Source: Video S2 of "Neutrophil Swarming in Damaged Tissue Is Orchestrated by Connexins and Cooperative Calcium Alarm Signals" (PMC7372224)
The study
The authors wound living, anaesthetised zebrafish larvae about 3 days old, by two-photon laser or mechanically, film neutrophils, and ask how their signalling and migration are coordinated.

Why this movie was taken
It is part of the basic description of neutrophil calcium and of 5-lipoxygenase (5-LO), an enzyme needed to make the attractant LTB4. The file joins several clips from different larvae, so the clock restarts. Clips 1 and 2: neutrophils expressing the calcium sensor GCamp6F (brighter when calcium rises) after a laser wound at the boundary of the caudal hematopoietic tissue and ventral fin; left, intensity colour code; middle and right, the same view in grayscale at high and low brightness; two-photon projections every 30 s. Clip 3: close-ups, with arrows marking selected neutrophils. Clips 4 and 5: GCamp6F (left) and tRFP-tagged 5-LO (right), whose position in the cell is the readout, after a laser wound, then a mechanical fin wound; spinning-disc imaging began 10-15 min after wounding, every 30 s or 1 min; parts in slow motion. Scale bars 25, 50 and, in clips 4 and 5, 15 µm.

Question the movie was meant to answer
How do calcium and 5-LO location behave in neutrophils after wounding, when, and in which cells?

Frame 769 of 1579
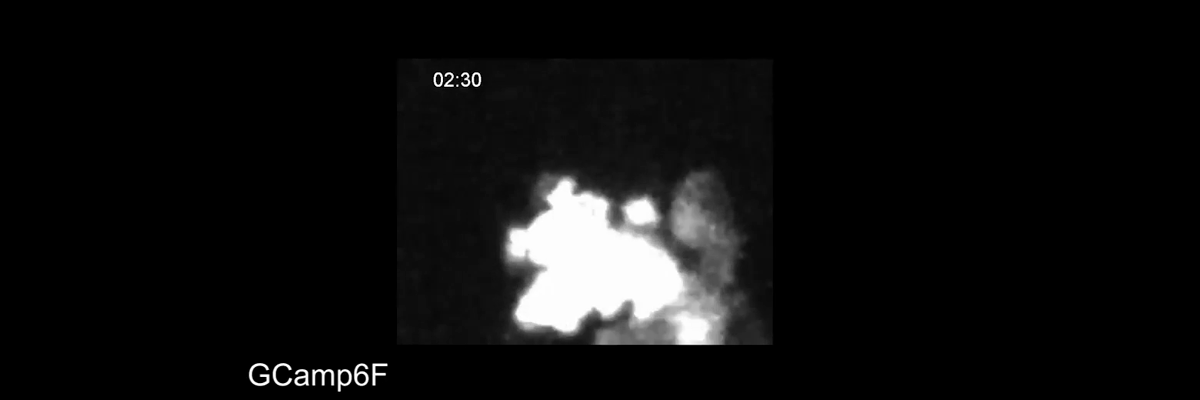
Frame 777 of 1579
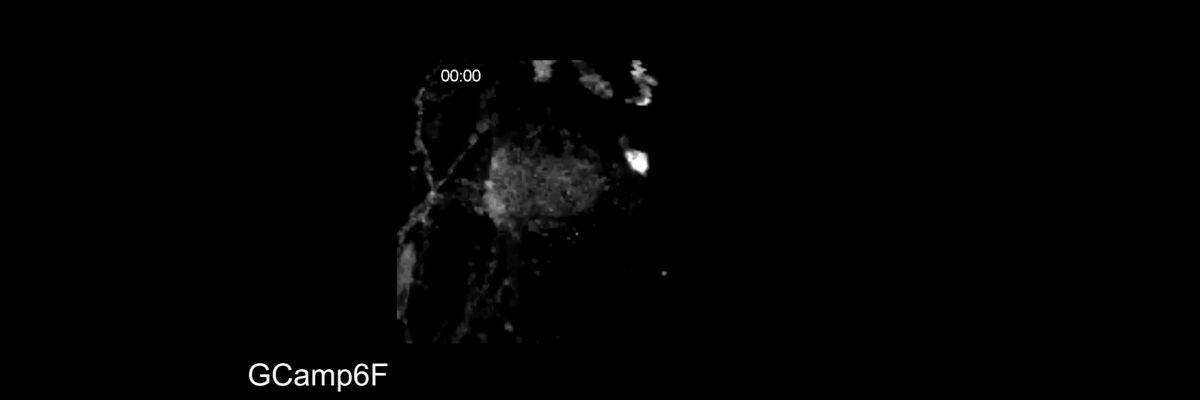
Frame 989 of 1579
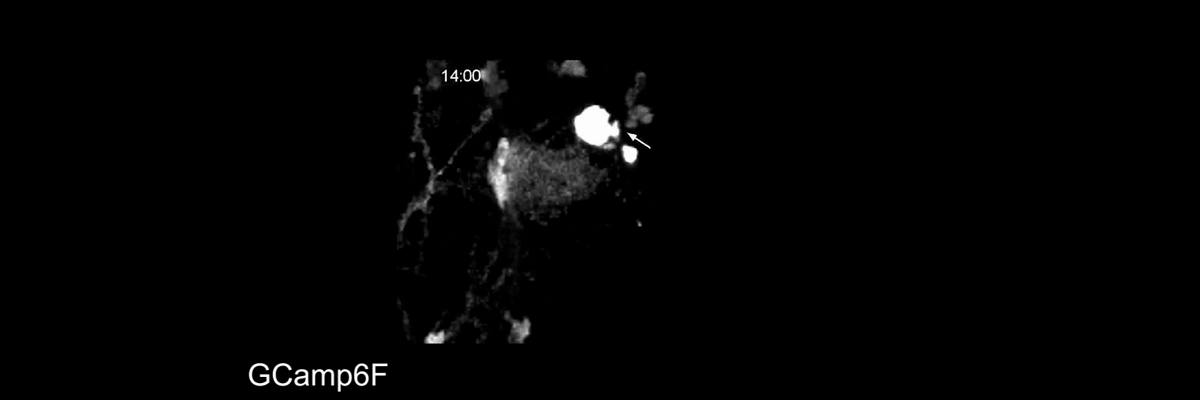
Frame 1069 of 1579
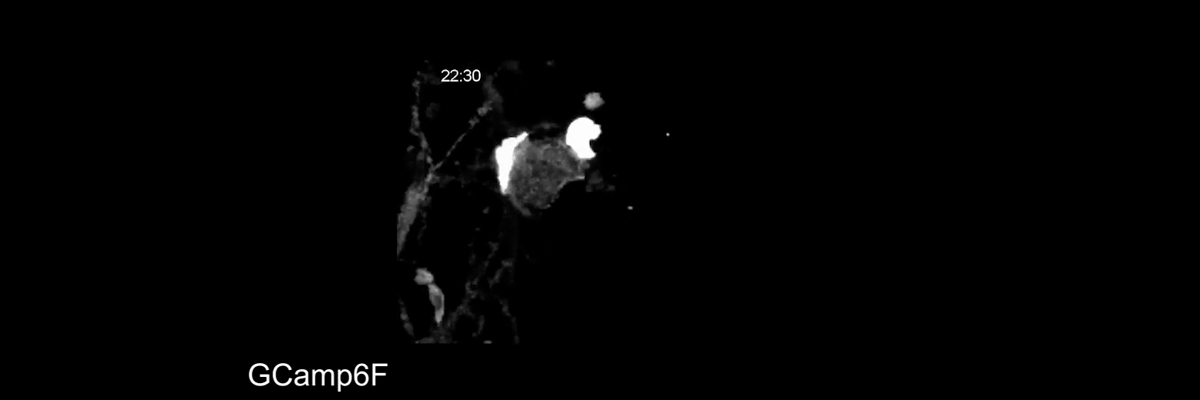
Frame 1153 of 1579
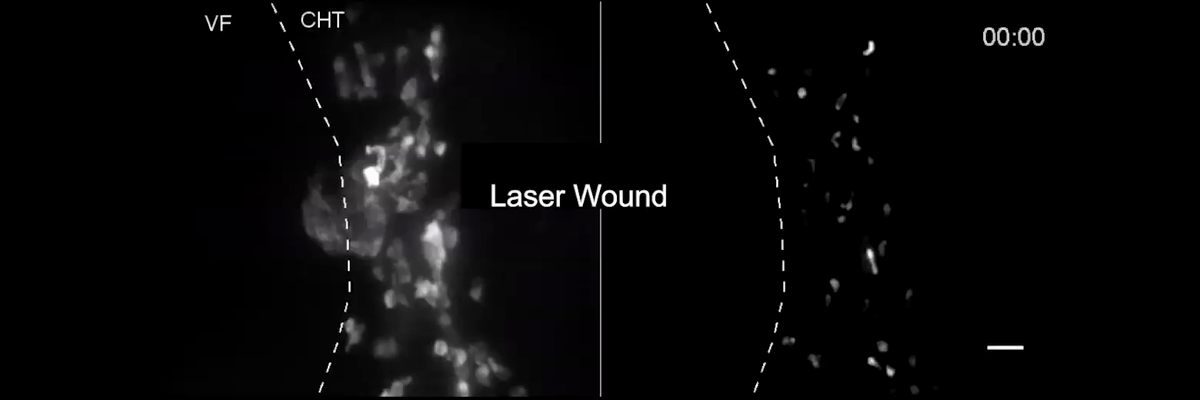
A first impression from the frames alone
A neutrophil moulded to the wound margin shows repeated calcium pulses but seeds no swarm. A cell flattens into a bar along the boundary with damaged tissue and flares at about 02:00. It dims by 14:00, and the notes record further flares at 14:30, 18:00 and from 20:30. It stays bar-shaped and no dense cluster forms around it, although a swarm grows across the same wound. High, repeated calcium is therefore not sufficient for seeding. Inference: the pulses may come from touching dead tissue or from mechanical load, and seeding may need a second event such as LTB4 output, death, or responders within reach. Its identity as a neutrophil is probable, not proved.

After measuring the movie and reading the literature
A wound-edge neutrophil flashes calcium without a swarm
In one zebrafish wound, a bright patch of probably one or two neutrophils flattened on the edge raised its calcium several times in 22 minutes without gathering a crowd, but the group across the wound stayed small too and its bright area ended up close to the same size, so this does not show that calcium is insufficient to start a swarm.

This rests on one bright focus in one clip of one larva. There is no death dye, no 5-LO reporter and no depth information, so cause, cell number and even neutrophil identity are untested.

Neutrophils that reach dead tissue in this model raise their calcium, and the paper argues that neighbours must share this alarm before a swarm grows. The first reader saw a cell flattened on a laser-wound edge that pulsed repeatedly without drawing a crowd, while a swarm grew opposite, and concluded that calcium is not sufficient.

The pulses are real. A cell with a pseudopod settles on the margin, flares at 02:00, stays high to about 10:30, dims by 14:00 and re-flares at 14:30, 18:00 and 20:30. The rises appear at four thresholds, with no matching rise in the opposite cluster. Peaks are saturated and late pulses are short.

The description needs correcting. The bar rounds up for about six minutes. It may not remain one cell: bright area goes from about 80 to 150 um2, a neutrophil merges with it by 09:00, and two lobes show at 15:00-17:00. Against this, area had reached 143 um2 before the merger and did not rise afterwards.

The contrast is weak but not absent. The opposite focus was about twice the bar's size for most of 04:00-19:30, which favours the reader. It then lost bright area, and the bar was 96% of it at 20:30-21:00 and 83% at 22:30. It peaked near 300 um2, whereas the paper's mean laser-wound cluster is about 770 um2 near 19 minutes (Fig S1F). Neither focus became a large swarm. In the two other margin cases that I examined, flaring cells did precede growth: the PI-lined rim in mmc4 and clip 2, after a seven-minute wait. So non-growth here does not show that calcium is insufficient.

The likeliest reading is the paper's own contact-triggered flux (Fig 3B,C). Few arrivals may explain the small size; that is inference. The 18:00 pulse follows a bright body at the bar's end, so contact transmission is possible for that pulse only.

The source plots such fluxes, bright small objects (Fig 1F) and wounds with several unequal foci (Fig S3A), and requires cooperation in the primary cluster. Fig 3D appears to crop this bar away. Isles and colleagues report non-pioneer wound neutrophils. What remains new is one fluctuating margin trace, of low interest.

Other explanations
1. Calcium truly insufficient; a second event (5-LO, LTB4, death) decides seeding. About 0.15. For: about 20 min of flux without a crowd, a merger that did not enlarge it, and a larger opposite focus for most of the clip. Against: n=1, no readout of any second event, two other margin cases did seed.
2. Late pulses are contact-transmitted or two cells summing. About 0.35 for late pulses; compatible with the best explanation. For: two lobes at 15:00-17:00; bright body at the upper end at 17:30, one sample before the 18:00 flare. Against: no visible contact before 14:30 or 20:30; the visible merger at 08:00-09:00 gave no pulse.
3. Mechanical load from spreading or wound contraction. About 0.1. For: far edge moves from x=604 to 588 between 14:00 and 22:30, with the late pulses; spreading coincides with the first flare. Against: the long flux of 04:30-10:30 occurs with the edge steady (606-609) and the cell rounded.
4. Non-neutrophil cell or autofluorescent rim. About 0.1. For: a rim is already visible at 00:00 and rims persist in other wounds. Against: pseudopod, body movement, pulses, lyz driver.
5. Display or editing artefact. Below 0.03.

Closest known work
Nearest: PMC7372224 (source, opened). Same: contact-triggered flux in pioneers and the need for a cooperating cluster. Left as new: one margin focus that fluxes, dims and re-fluxes (n=1), and its fate.
PMC8298094 (Isles 2021, passages opened): zebrafish swarms form around one pioneer, and nearest-neighbour wound neutrophils do not join. Same: not every wound neutrophil is a seed. Differs: tail-fin wound; no calcium trace of non-pioneers in the passages read.
PMC9038224 (review, passages opened): small groups of pioneers on necrotic tissue generate the alarm; transient swarms occur. No single-cell case in the passages read.
PMC11201259 (search result only): ATP and formyl peptides drive calcium and LTB4 in human neutrophils.

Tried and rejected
Splice or gain artefact for the 14:30 flare: rejected. Fixed-ROI p99: saturated, uninformative. Contraction as driver of the main flux: not supported, edge steady then; the edge measure is unreliable at 02:30-03:30, where it jumps to 616. Strip means late in the clip underestimate the bar because it drifts right, so a wider box at four thresholds was run. Its regions touch at 15:30, 17:00 and 17:30, so cluster values there are less certain. My earlier statement that the opposite focus "never seeded more" was too strong: it was twice the bar for most of the clip. Early mmc4 area values (frames 61-115) are contaminated by a freeze, box and inset and were not used. Drug-treated wounds in mmc5 and Fig S3A were not used as controls.

